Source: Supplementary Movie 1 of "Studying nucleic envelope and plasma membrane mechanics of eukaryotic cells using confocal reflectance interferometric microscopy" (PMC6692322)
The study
The authors build a label-free, depth-resolved (1.5 µm) interferometric reflectance microscope and use it to measure nanometre-scale height fluctuations of interfaces in living mouse embryonic stem cells (E14).

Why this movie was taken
It is one of three animations, each with the focus at a different depth; this one is the bottom region of the cell, at the cell–dish interface (Z = 0 µm). No dye or marker is used. The single panel is a 3D surface reconstructed from the optical phase of interferograms: X and Y axes run 0–15 µm, the vertical axis is height in nm (labelled about −100 to 200), so vertical scale is greatly exaggerated. Colour appears to follow height, blue low to dark red high; no colour bar is shown. The system records at about 70 Hz, but the movie's frame interval and playback speed are not stated and no clock is printed. The dish coating for this cell is not stated.

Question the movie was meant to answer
How does the measured height at the bottom of the cell behave over time, across the cell and its surroundings?

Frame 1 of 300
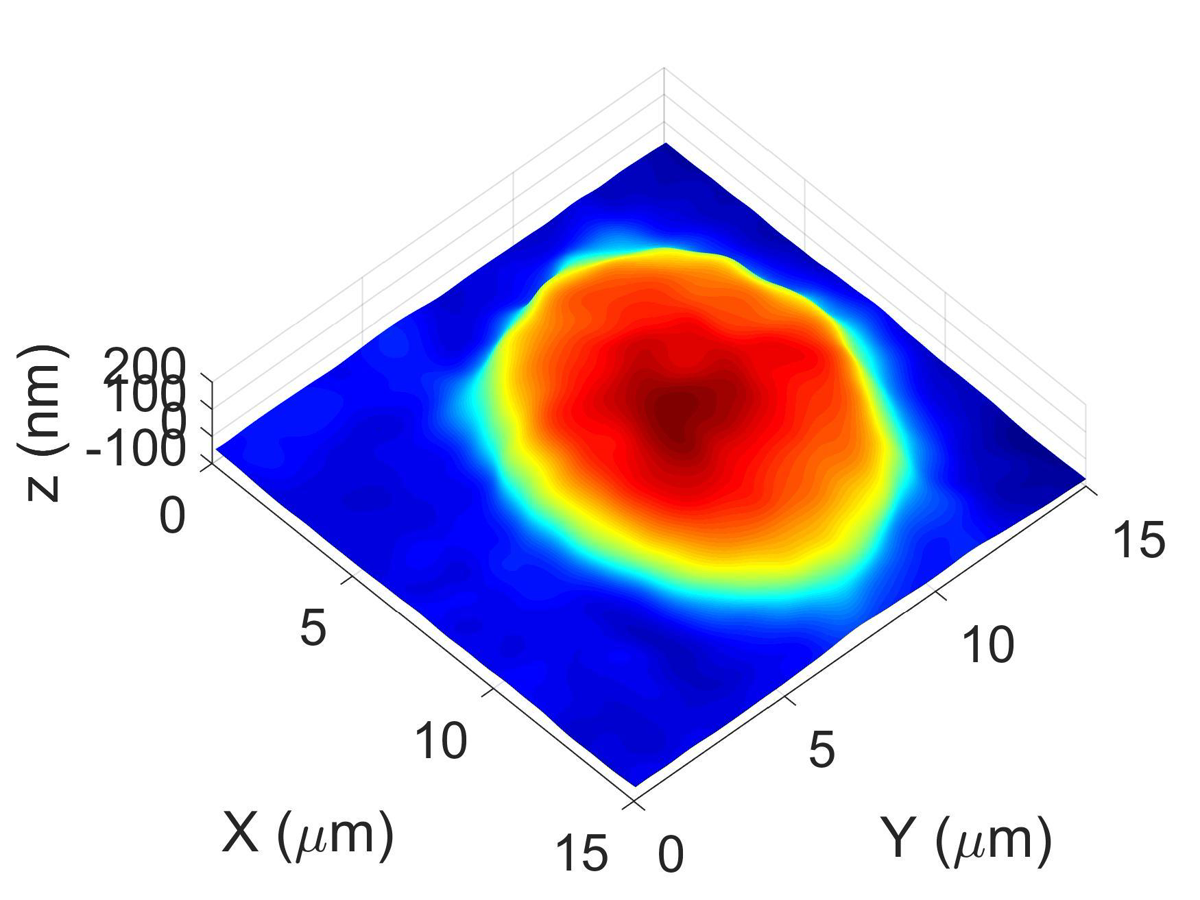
A single mouse embryonic stem cell rests on the dish, and the focus is on its underside, where the plasma membrane, the actin cortex beneath it and any adhesions meet the substrate. In living cells generally, thermal forces and ATP-driven myosin and actin turnover make such a membrane flicker by nanometres, while cortical tension, membrane stiffness and attachment to the dish restrain it. The movie asks how large that motion is here, using the cell-free dish as a built-in reference for instrument noise.

At this first moment the cell has a compact, slightly elongated footprint roughly 9 by 11.5 µm, with only slight bulges at its margin and no long protrusions, which fits a weakly spread cell whose cortical tension keeps it rounded. The phase-derived height climbs steeply at the cell's edge and peaks in an irregular, lobed central area roughly 250 nm above the low, almost flat dish. The dome probably does not trace the membrane's true shape: cytoplasm differs from medium in refractive index, and light reflected within the 1.5 µm depth section can mix, so both can shift phase. The central peak could reflect a wider membrane–dish gap or denser contents above it. One frame cannot yet show fluctuation.

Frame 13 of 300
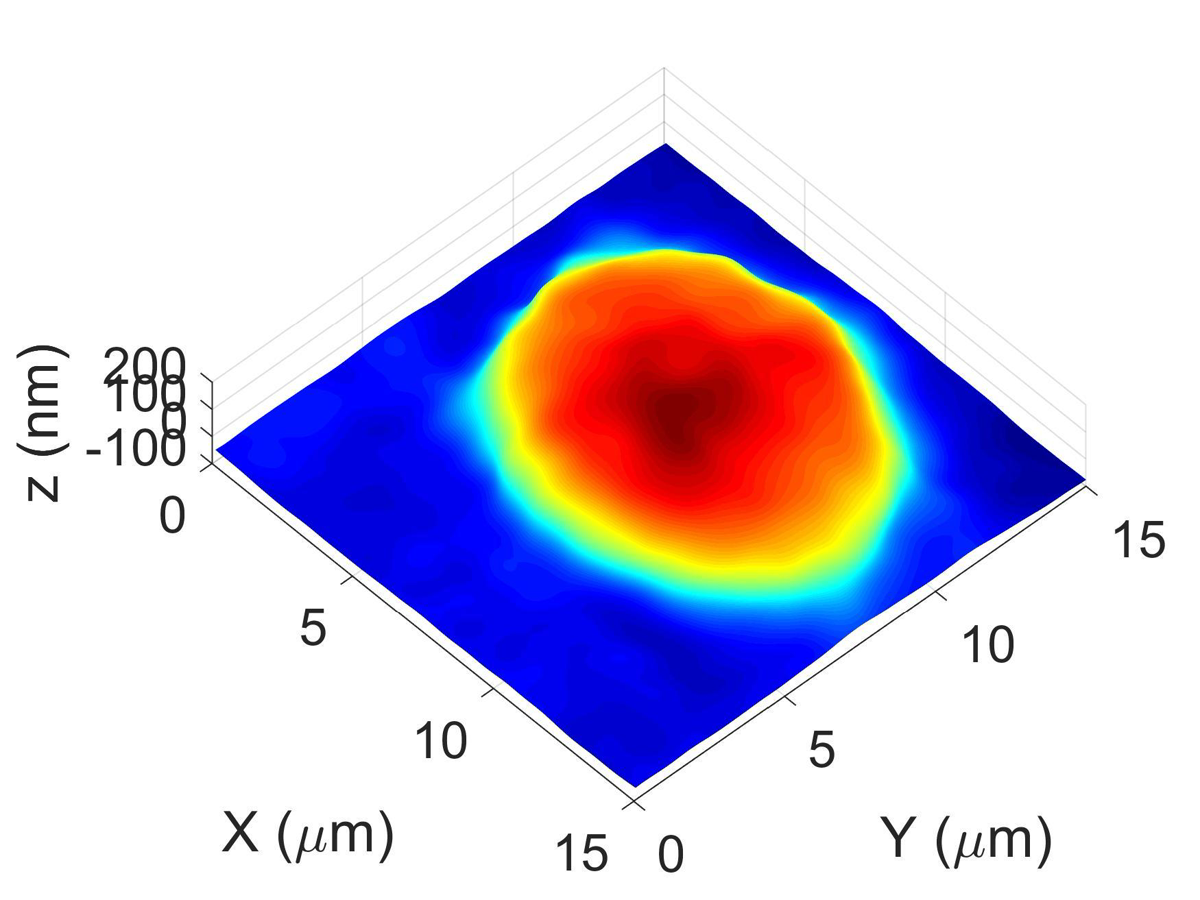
The cell's underside holds its shape over this interval. Its outline, the steep rise at its edge and the lobed central peak all stay in place relative to one another. The whole measured surface, bare dish included, sinks by about 2 nm as one unit. A motion that the dish shares is not membrane flicker; it probably reflects a drift in the optical path or in the dish itself. Beyond it, faint contour changes appear over cell and dish alike.

The central lobes therefore stand still over this brief stretch rather than flickering from frame to frame, although persistence alone does not say whether they come from the cell's base, from material just above it or from the optical background. Any real flicker must be small beside a relief of a few hundred nanometres. In T cells touching a surface, interference reflection methods found transverse motions of several nanometres on average in micrometre-sized membrane zones (PMC4361759), and motion here is probably no larger. If the movie runs at the 70 Hz recording rate, these frames span only about 0.2 s, too brief to expect visible spreading or cortical remodelling.

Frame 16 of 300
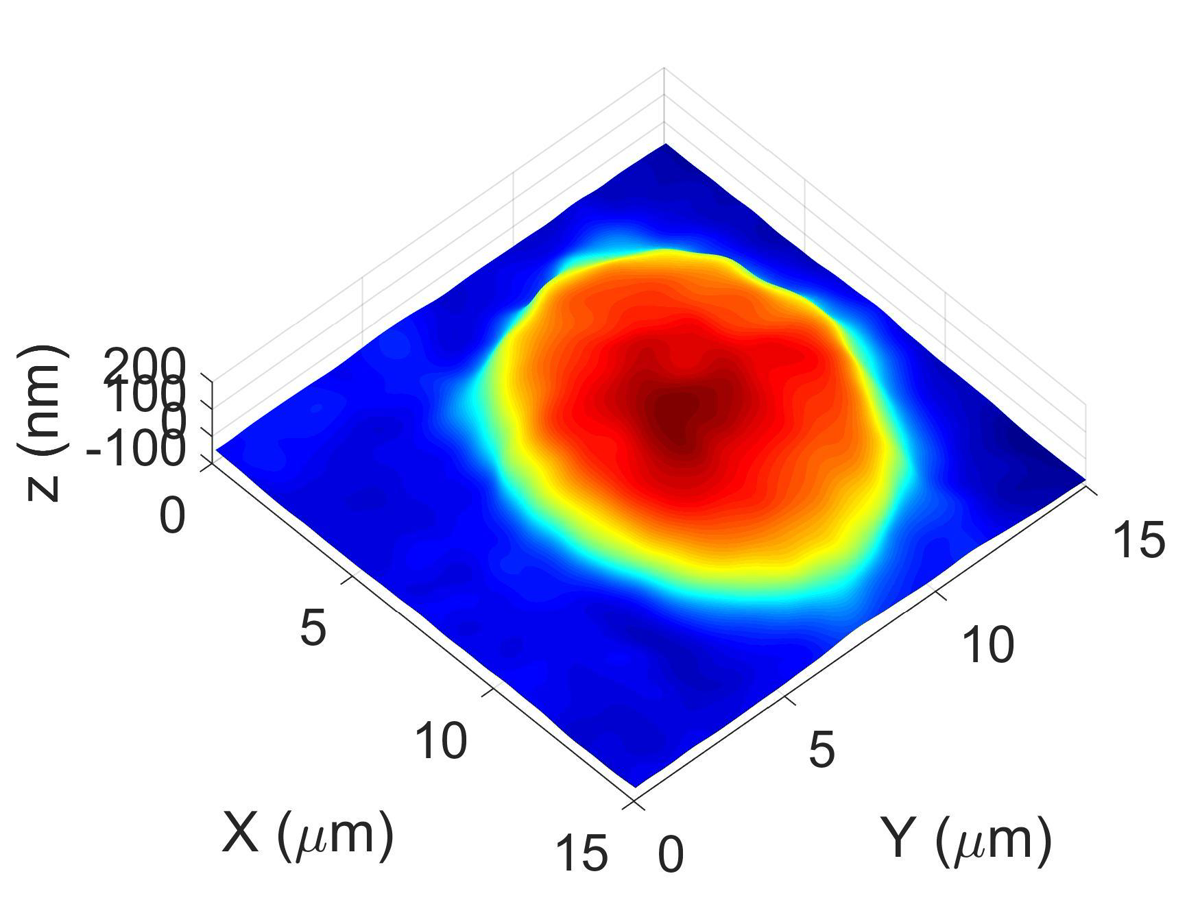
The cell's base does not visibly change over these three frames: its margin, the small bulges along it and the lobed central peak keep their positions. The peak's inner contours shift slightly from frame to frame without a consistent direction, and the bare dish changes about as faintly, so there is still no membrane motion that can be told apart from noise.

The peak's persistence so far rules out only a fast flicker, not a slow deformation. At 70 Hz this step would last about 0.04 s, whereas in other cells cortical actin and myosin turn over in seconds to tens of seconds. A cortex-driven change in the membrane–dish gap could therefore look frozen here. Thermal undulations can be this fast, but adhesion and cortical tension probably keep them to a few nanometres or less.

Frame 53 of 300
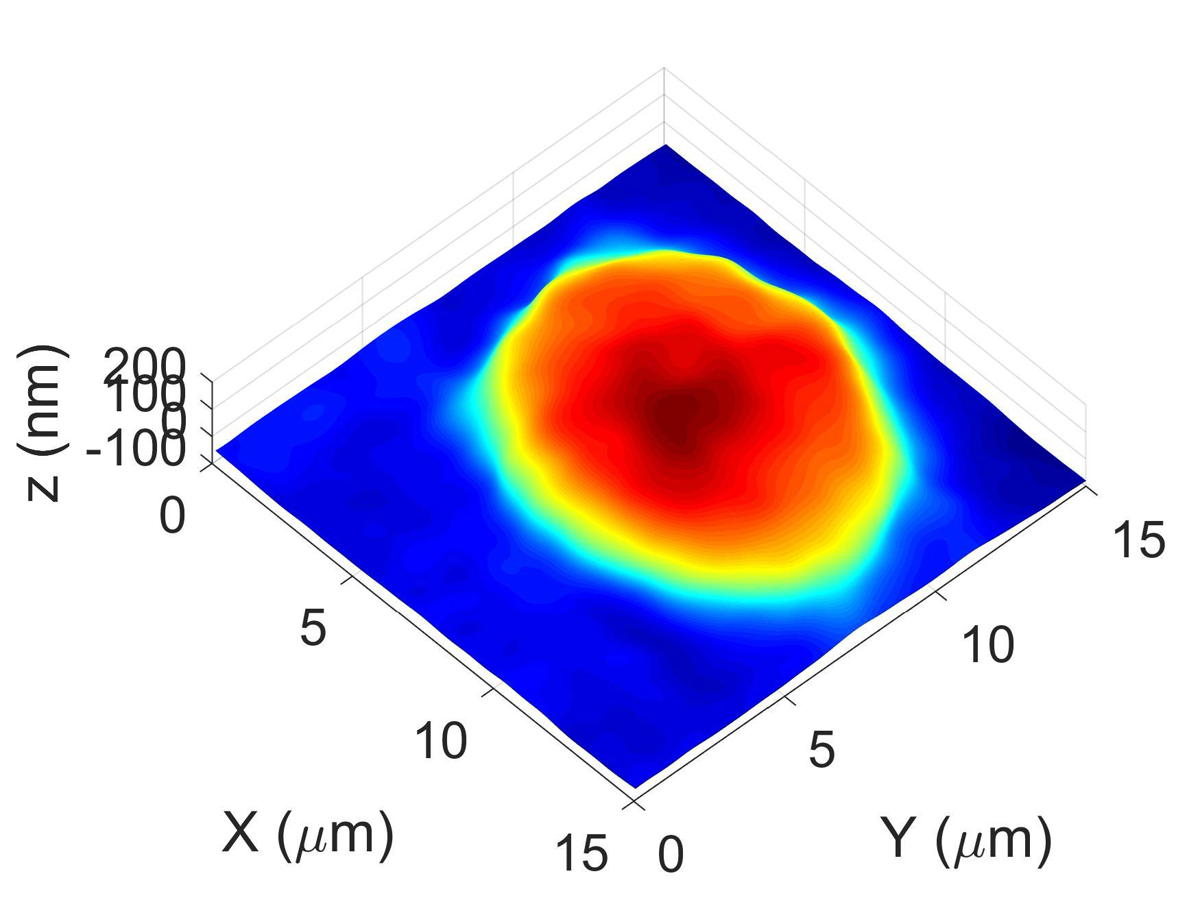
The cell's base again holds its form, now over the longest interval so far: the margin neither advances nor retracts relative to the dish, no bleb or protrusion appears, and the lobed central peak stays in place. The whole measured surface sinks by a further 3 nm or so, the bare dish as much as the cell, so this is again a shared drift and not the base settling onto the dish. The faint variation that remains is similar over cell and dish.

If the movie plays at 70 Hz this interval is only about 0.5 s, in which the edges of other cells would usually move by tenths of a micrometre or less, so slow spreading or retraction would also look still. The fixed lobes fit a standing variation in the membrane–dish gap, or large, slow-moving contents such as the lower part of the nucleus contributing to the phase. Small vesicles in other cells typically move only a fraction of a micrometre in this time, so they are not excluded either.

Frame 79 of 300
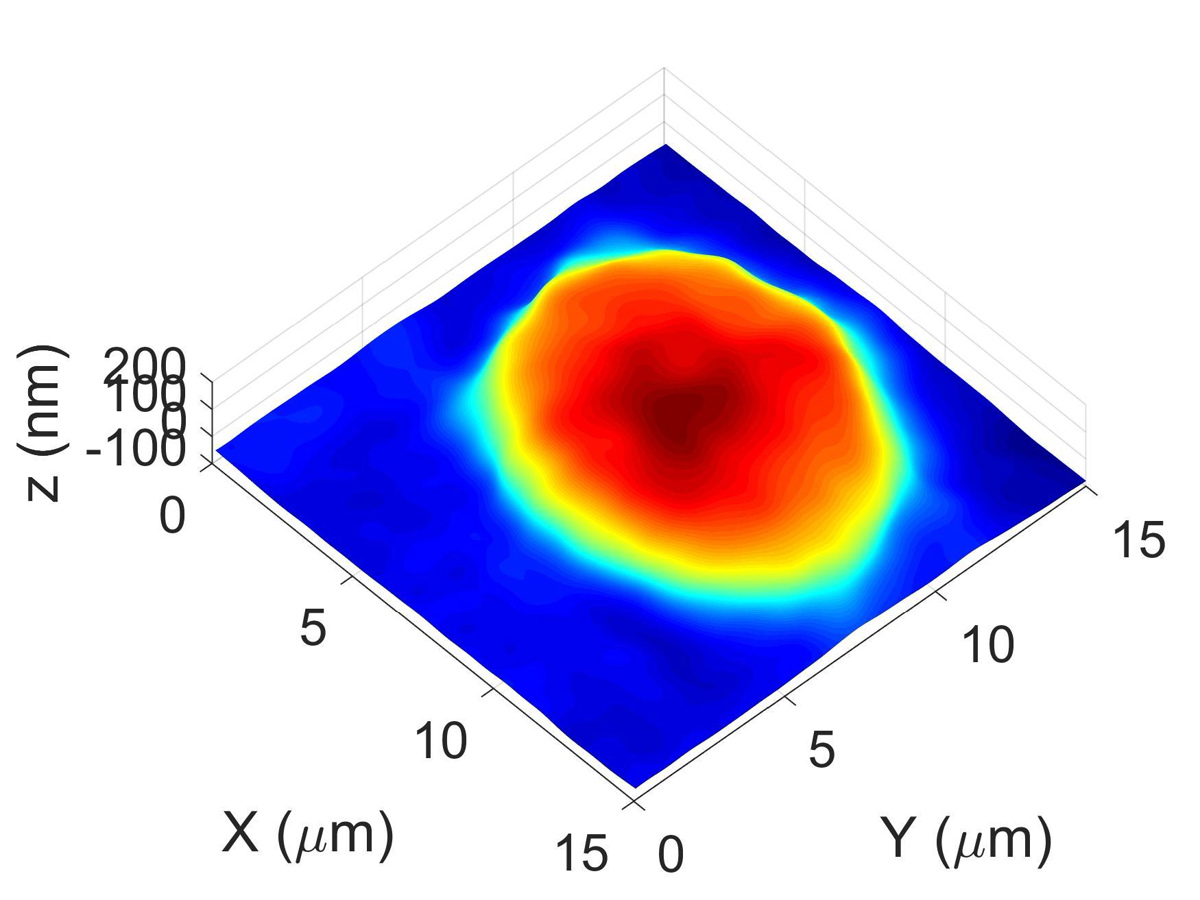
The cell's base keeps its form again. The margin and its small bulges stay in place, and the highest part of the central peak broadens or narrows slightly without a lasting trend. The bare dish varies about as faintly, so these shifts cannot be assigned to the membrane.

At 70 Hz the movie has covered only about 1.1 s, too little to show slow spreading, but the stillness does argue against rapid blebbing or sudden detachment of the base. The lobes' persistence still fits either a standing membrane–dish gap or slow-moving contents just above it. Nanometre flicker may continue beneath this relief, but revealing it would require subtracting both the mean height at each point and any rise or fall that the dish shares, then comparing what remains over the cell with what remains over the dish.

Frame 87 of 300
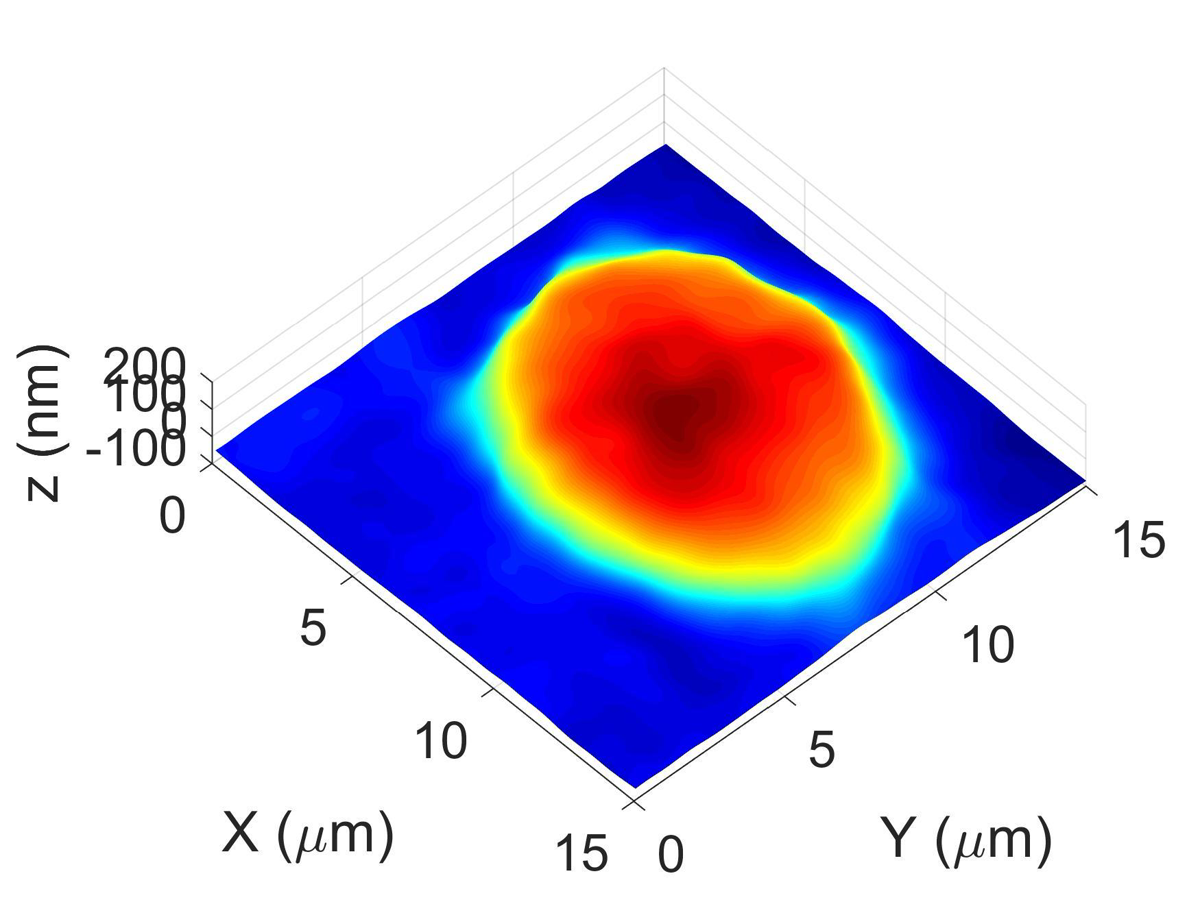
The cell's base does not visibly change over these eight frames, about 0.1 s if the movie runs at 70 Hz. Its margin and lobed central peak hold their places, and the small shifts in the peak's inner contours come and go between neighbouring frames. The bare dish also varies faintly, so no membrane movement stands out, and the interval is too short to test slower cortical remodelling or spreading.

The dish comparison used in earlier notes needs a caution: bare dish is only an approximate noise reference. Cytoplasm is optically closer to glass than medium is, so the interface beneath the cell probably reflects more weakly and gives a noisier phase. Slightly larger variation over the cell would therefore not by itself prove membrane flicker. Material moving within the 1.5 µm depth section could add to it too.

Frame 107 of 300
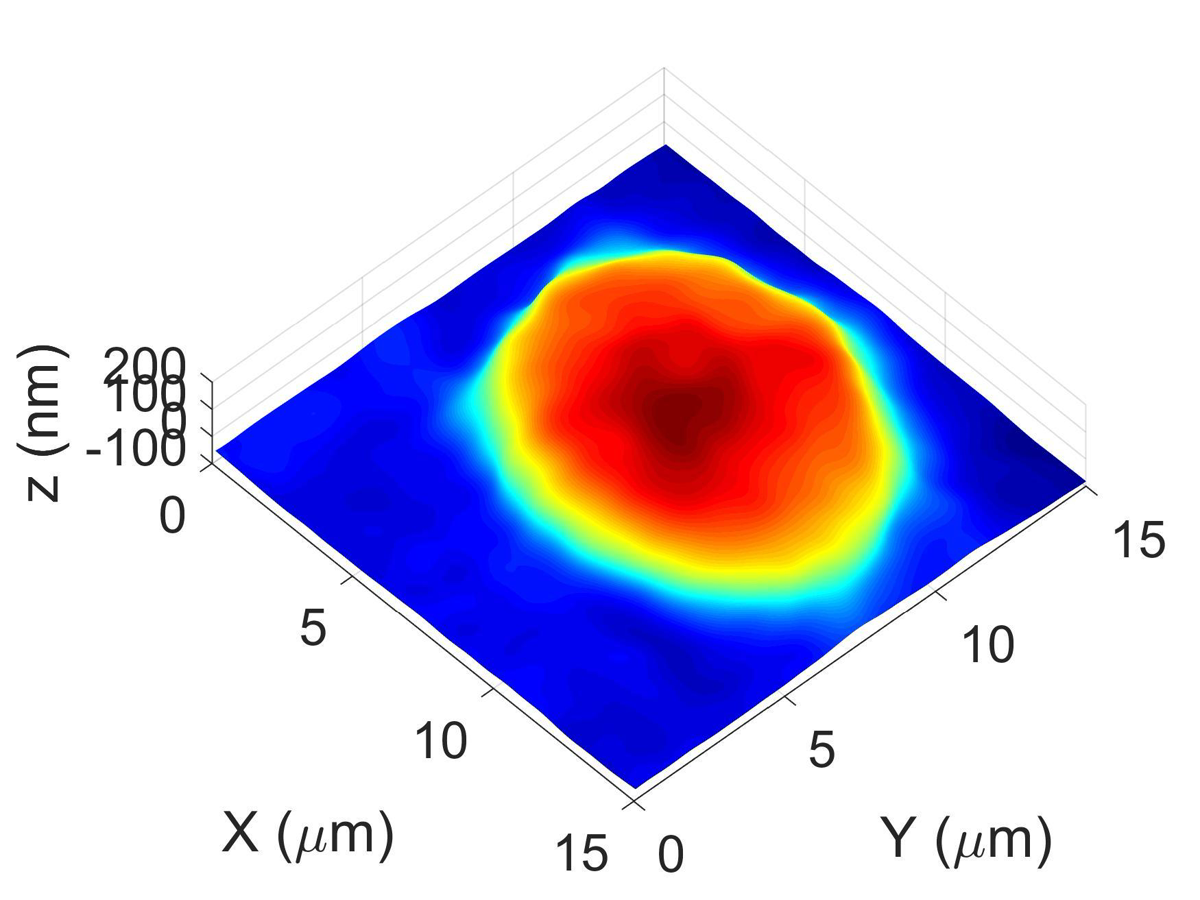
The cell's base does not visibly change over these 20 frames, about 0.3 s if the movie runs at 70 Hz: the margin keeps its bulges, and the lobed central peak stays in place while its highest part varies slightly, without a trend. The measured height of cell and dish together drifts down by about 2 nm, so the base does not move relative to the dish. This adds no sign of blebbing or detachment, but is still too short to test slow cortical remodelling.

The bare dish also carries a faint standing relief, including a shallow trough just outside the cell that persists throughout. Persistence alone is therefore not enough to assign the central lobes to the cell: an optical background, or material adsorbed on the dish, would persist too. The lobes stand out more strongly than the dish relief, so a cellular origin remains likely, but their finer contours could include some of this background.

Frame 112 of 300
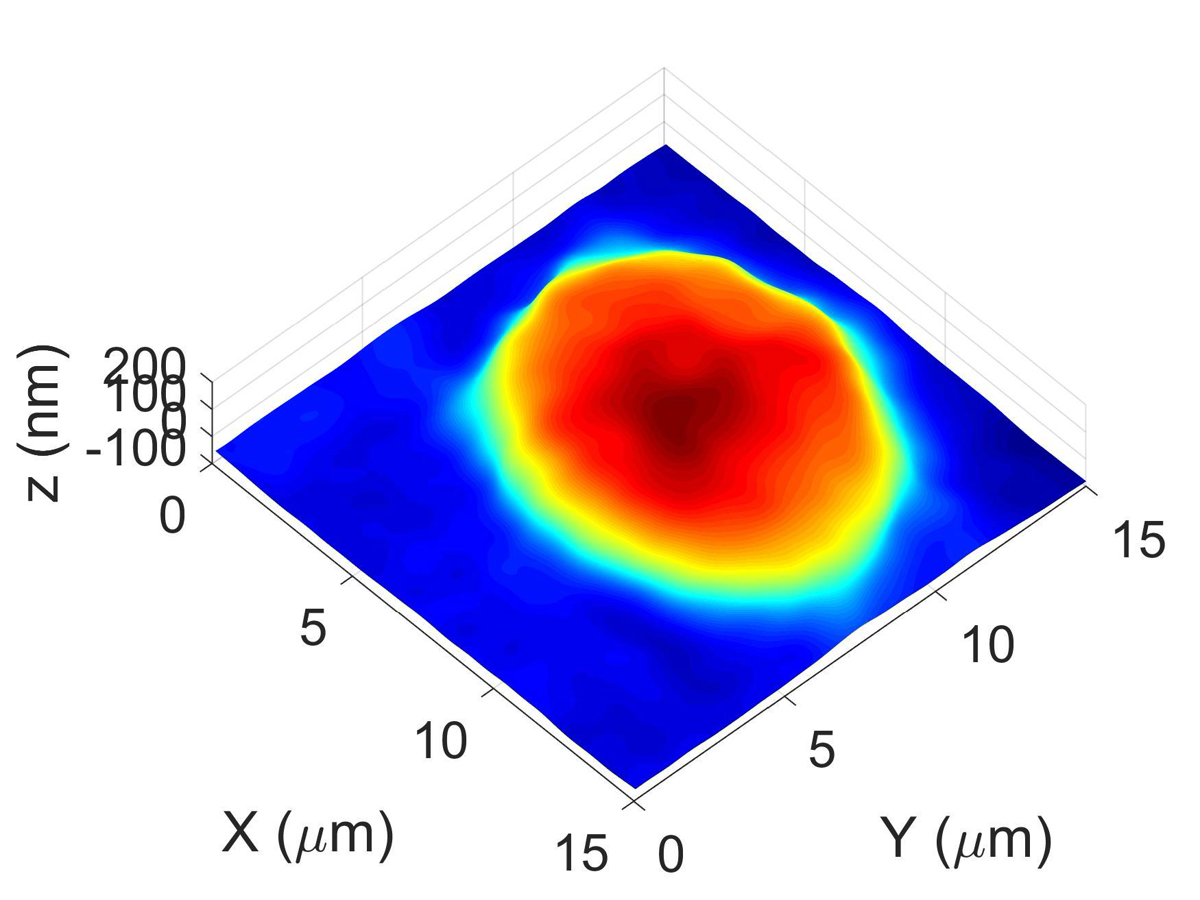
The cell's base does not visibly change over these five frames, about 0.07 s if the movie runs at 70 Hz. The margin and lobed central peak stay in place, and the slight change in the highest area is no larger than the flicker between neighbouring frames. The whole footprint neither lifts nor sinks relative to the dish, so there is no sign of the base detaching or pressing down as a unit.

This stillness does not mean that the membrane is at rest. In other adherent cells and model membranes, attachment to a substrate and to the cortex suppresses the broad undulations most strongly and leaves mainly short-wavelength ones. If the same holds here, many ripples would be narrower than the optical resolution and would average out within each measured point, so the recorded motion probably understates the local flicker.

